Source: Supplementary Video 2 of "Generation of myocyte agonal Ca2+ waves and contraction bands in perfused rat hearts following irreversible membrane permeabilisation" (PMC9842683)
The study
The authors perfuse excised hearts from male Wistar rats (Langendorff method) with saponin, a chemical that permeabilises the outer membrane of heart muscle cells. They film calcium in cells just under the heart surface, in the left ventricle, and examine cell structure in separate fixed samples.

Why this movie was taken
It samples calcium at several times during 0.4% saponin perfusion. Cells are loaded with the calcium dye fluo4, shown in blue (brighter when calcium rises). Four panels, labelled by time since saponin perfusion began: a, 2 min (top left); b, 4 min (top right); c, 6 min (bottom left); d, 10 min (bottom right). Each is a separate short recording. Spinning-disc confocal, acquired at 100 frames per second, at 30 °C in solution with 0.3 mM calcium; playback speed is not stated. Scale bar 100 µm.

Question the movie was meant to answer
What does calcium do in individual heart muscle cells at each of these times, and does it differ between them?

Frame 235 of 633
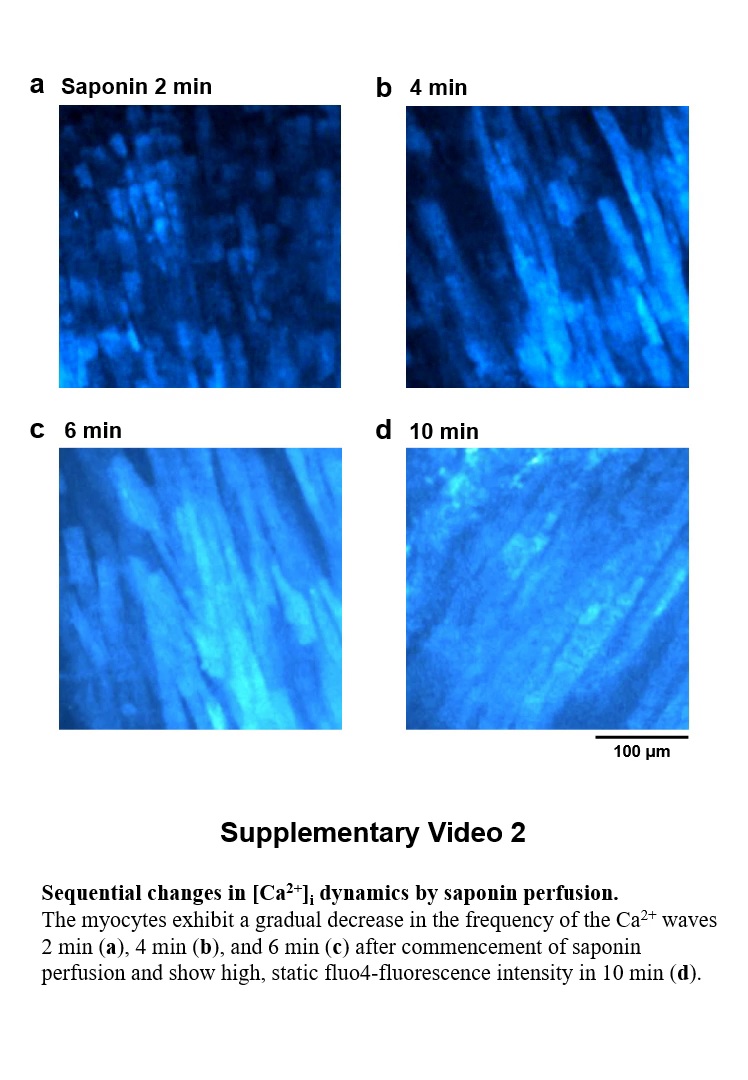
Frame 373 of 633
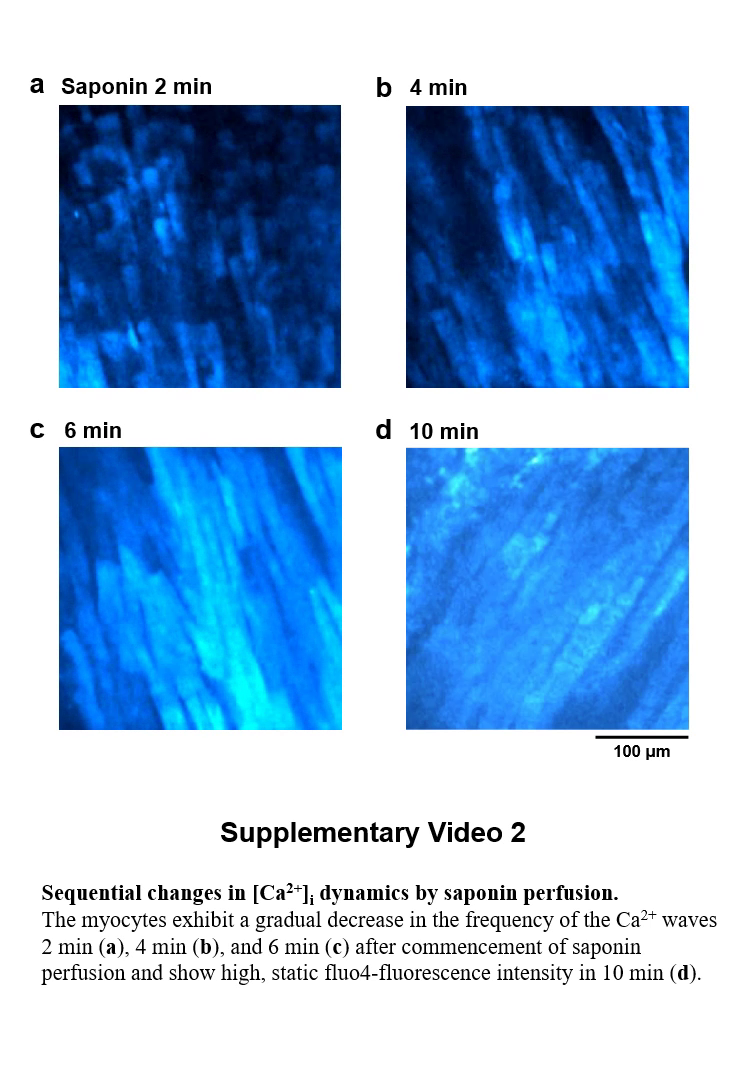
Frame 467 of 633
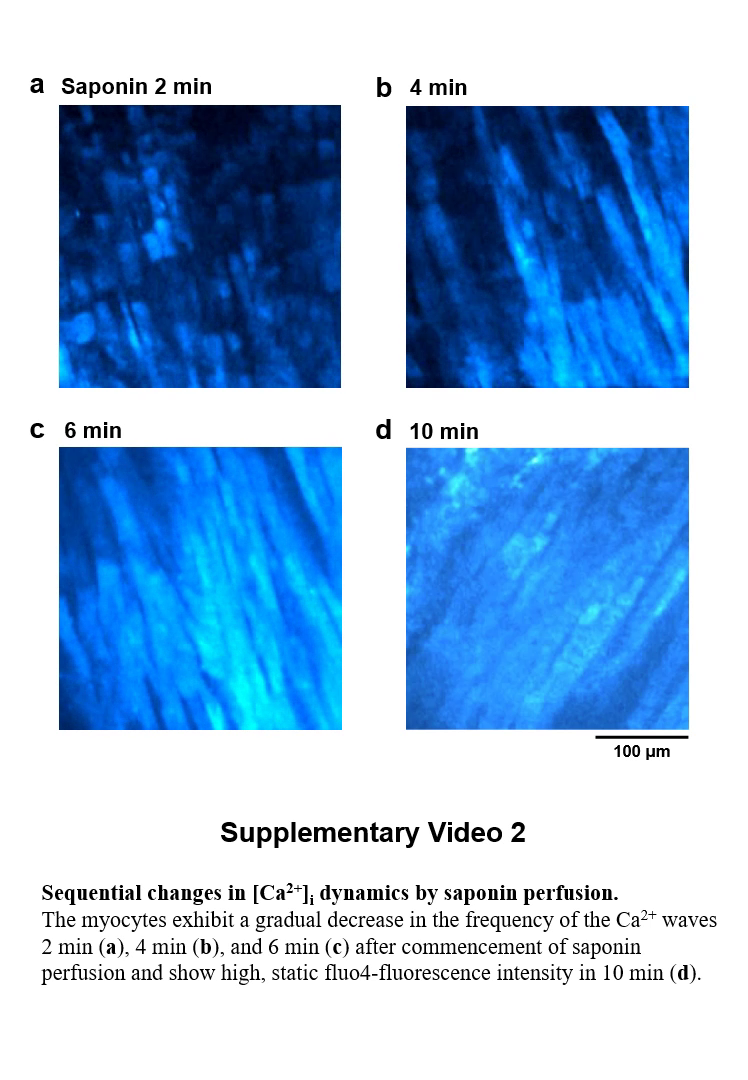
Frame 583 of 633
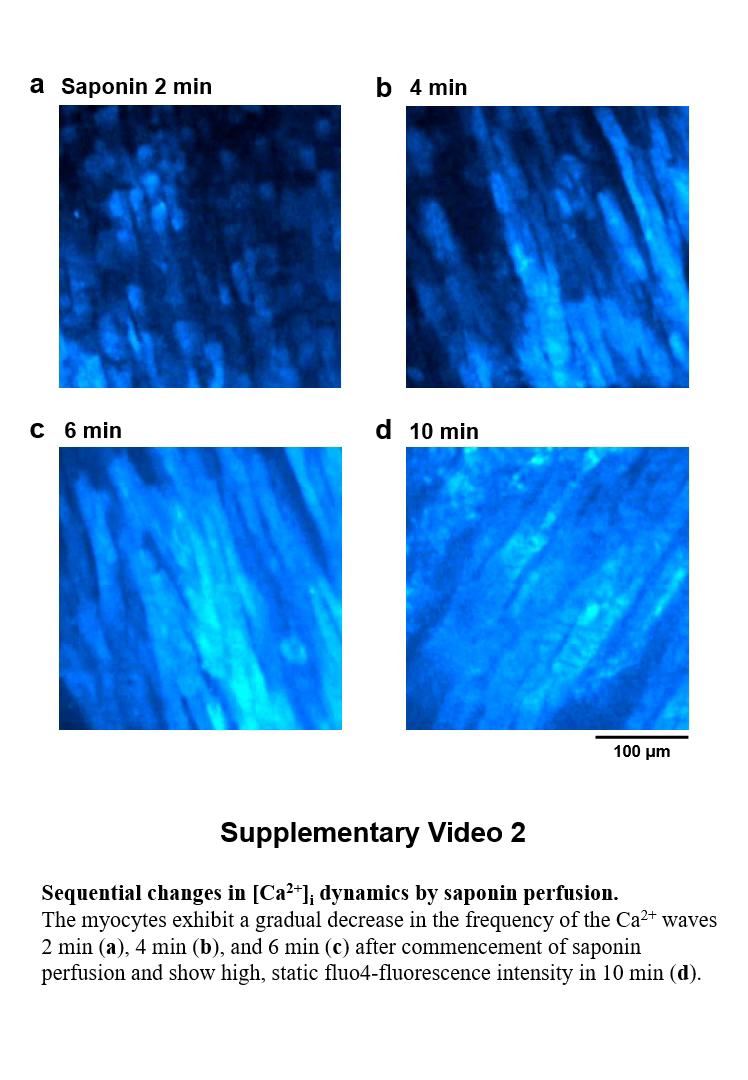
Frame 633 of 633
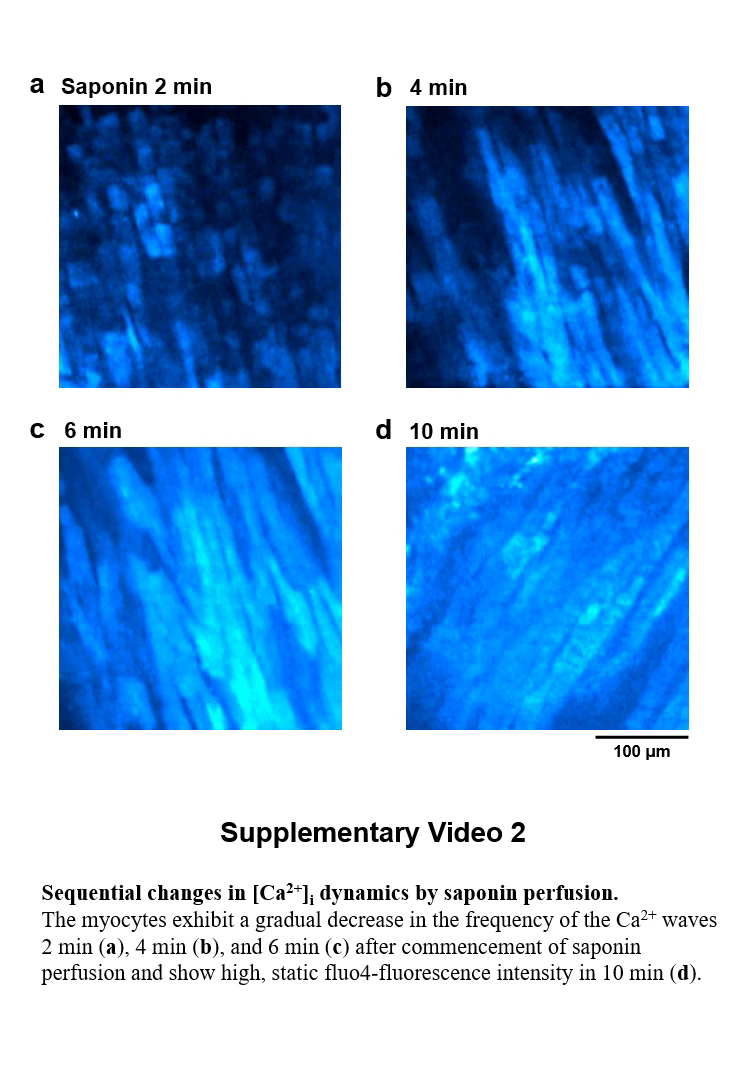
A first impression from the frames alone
At 6 min the cells that still fire may be those with the lowest resting calcium. Seen: one clear ignition begins in a cell darker than its neighbours, while the central bright strip changes little; about two fifths of the field never fires. Inference: cells may cross individually from wave-firing to sustained elevation, so the population slowdown would include cell-by-cell failure as well as uniform slowing. Baseline brightness could then predict which cells stop firing. Dye loading differences and saturation are rival explanations.

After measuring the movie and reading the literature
Heart cells seem to quit firing separately
In one six-minute clip of heart muscle with leaky cell membranes, about a third of the filmed area stayed steady while neighbouring cells still fired calcium waves; steady areas were more often bright, but that does not show that resting calcium decides which cells stop.

The tests that would settle this cannot be run here: no cell can be followed from 4 to 10 min, fluo4 gives no calibrated calcium, and there is one 6-min field. The fairest brightness test was not significant (p=0.12).

Saponin opens the heart cell membrane, calcium floods in, and cells answer with repeated calcium waves that fade over ten minutes. The first reader proposed that the cells still firing at 6 min have the lowest resting calcium, and that cells fail one by one.

One-by-one failure is the better supported half. Frames 317-471 are one real recording, later repeated. Of cell-sized tiles, 13 of 51 (16 of 50 on a shifted grid) are flat at 6 min beside firing ones. At 4 min it is 1 of 40, or 2 of 40 in a clip cut to match wave cycles; at 10 min 49 of 49. Video 1 shows almost none before saponin or at 1 min. Firing areas also slow, from 38 to 74 frames between waves. A regular oscillator needs about 35% silent area to fit the wave counts. Random firing, however, fits almost as well without any silent cells, so part of the silence may be slow cells caught between waves. Whether silence is permanent was not seen.

The resting-calcium half is weak. Both ignitions exist, but the one at 393 is dark because it had just relaxed from an earlier wave, and the one at 427 is dark only locally. Silence is commoner in the brightest third of tiles (8 of 17) than the darkest (2 of 17), yet 8-9 of 17 bright tiles fire. A firing cell has a low minimum by definition; with mean brightness the link weakens. The largest silent region is of middling brightness, and 19% of silent area is darker than typical resting firing cells. Uneven dye, depth and haze explain brightness at least as well. Display clipping covers little of the silent area.

The source paper already states sporadic wave termination in individual myocytes with high static fluorescence, and shows patchy loss of mitochondrial potential. Its traced cells all fire at 6 min, including under calpain inhibitor and BDM. Traces last 5,120 ms, so the plotted minimum of about 12 waves/min is one wave per clip; zero-wave cells do not appear. The mean of 23 waves/min thus probably describes cells still firing, an inference about sampling.

What remains new is small: a silent share in one field, and that sampling point. The cause of termination is untested.

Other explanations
1. Slow cells caught between waves. FOR: the analysed traces last 5,120 ms and the clip is about as long (4 waves at 4 min in both; inferred); Poisson firing with mean 0.94 predicts 39% without a wave, exactly as seen. AGAINST: intervals are regular (CV 0.25 at 4 min; 0.33 at 6 min, cut short by the clip), silent area drifts only -2 grey levels (10th-90th percentile -9 to +2), and 41% is above the median firing peak. About 25% as main cause; likely for some dark silent areas.
2. Dye loading, depth or haze makes areas bright. FOR: a broad bright strip crosses many cells and a similar one is present at 4 min when nearly all fire; removing broad shading leaves rho 0.20-0.28 for the minimum but only 0.06-0.14 for the mean. AGAINST: silence itself is not explained by this, since bright areas fire at 4 min. About 55% as the main cause of the brightness link.
3. Saturation. FOR: blue clips widely; 7% of values in the central silent region exceed green 240. AGAINST: other silent regions have 0%. Display clipping about 10%; dye saturation cannot be tested.
4. Built-in coupling: a firing cell has a low minimum by definition. Applies in part (AUC 0.79 to 0.72, rho 0.36 to 0.22 on using the mean).
5. Looped or spliced frames: excluded for 317-471.

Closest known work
PMC9842683 (source, opened) is nearest: same recording, and it states cell-by-cell wave termination into high static fluo4. Left as new: a number for the silent share in one field, the remark that plotted frequencies contain no zero-wave cells, and a weak untested brightness link.
PMC13705572 (opened at passages): isolated rat cardiomyocytes exposed to snake phospholipase; calcium fluctuates, then rises, with time to hypercontracture varying more than two-fold between cells. Same: individual timing of failure. Differs: isolated cells, other agent, other endpoint; the passages read do not test resting calcium.
PMC4290493 (opened at passages): neighbouring myocytes in intact mouse heart differ in calcium transients. Differs: healthy, paced, no failing waves.
PMC7058634 (abstract in search only; not opened): theory of conditions for calcium oscillations.
The group's earlier agonal-wave, cryoinjury and Ca2+-paradox papers (source refs 7-9) did not come up in the searches and were not opened; the source says cryoinjured hearts also show high-frequency waves together with high static calcium.

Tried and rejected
Blue+green intensity: blue clips, replaced by green. Wave counts in the 2-min panel: too noisy to use. Silent level compared with nearby base and peak: median 0.52, undecided. Aligning the 4- and 6-min panels: r=0.37 against 0.33 for the next position, not used as proof. Random-shift null: significant for the minimum, not the mean. Renewal model: regular firing without silent cells is rejected, but random firing without silent cells is not. Brightness link at 4 min is the reverse (the few silent tiles are the dark ones, 6 of 7), probably because weak signal hides waves there. Cell segmentation was not done; tiles were used instead.

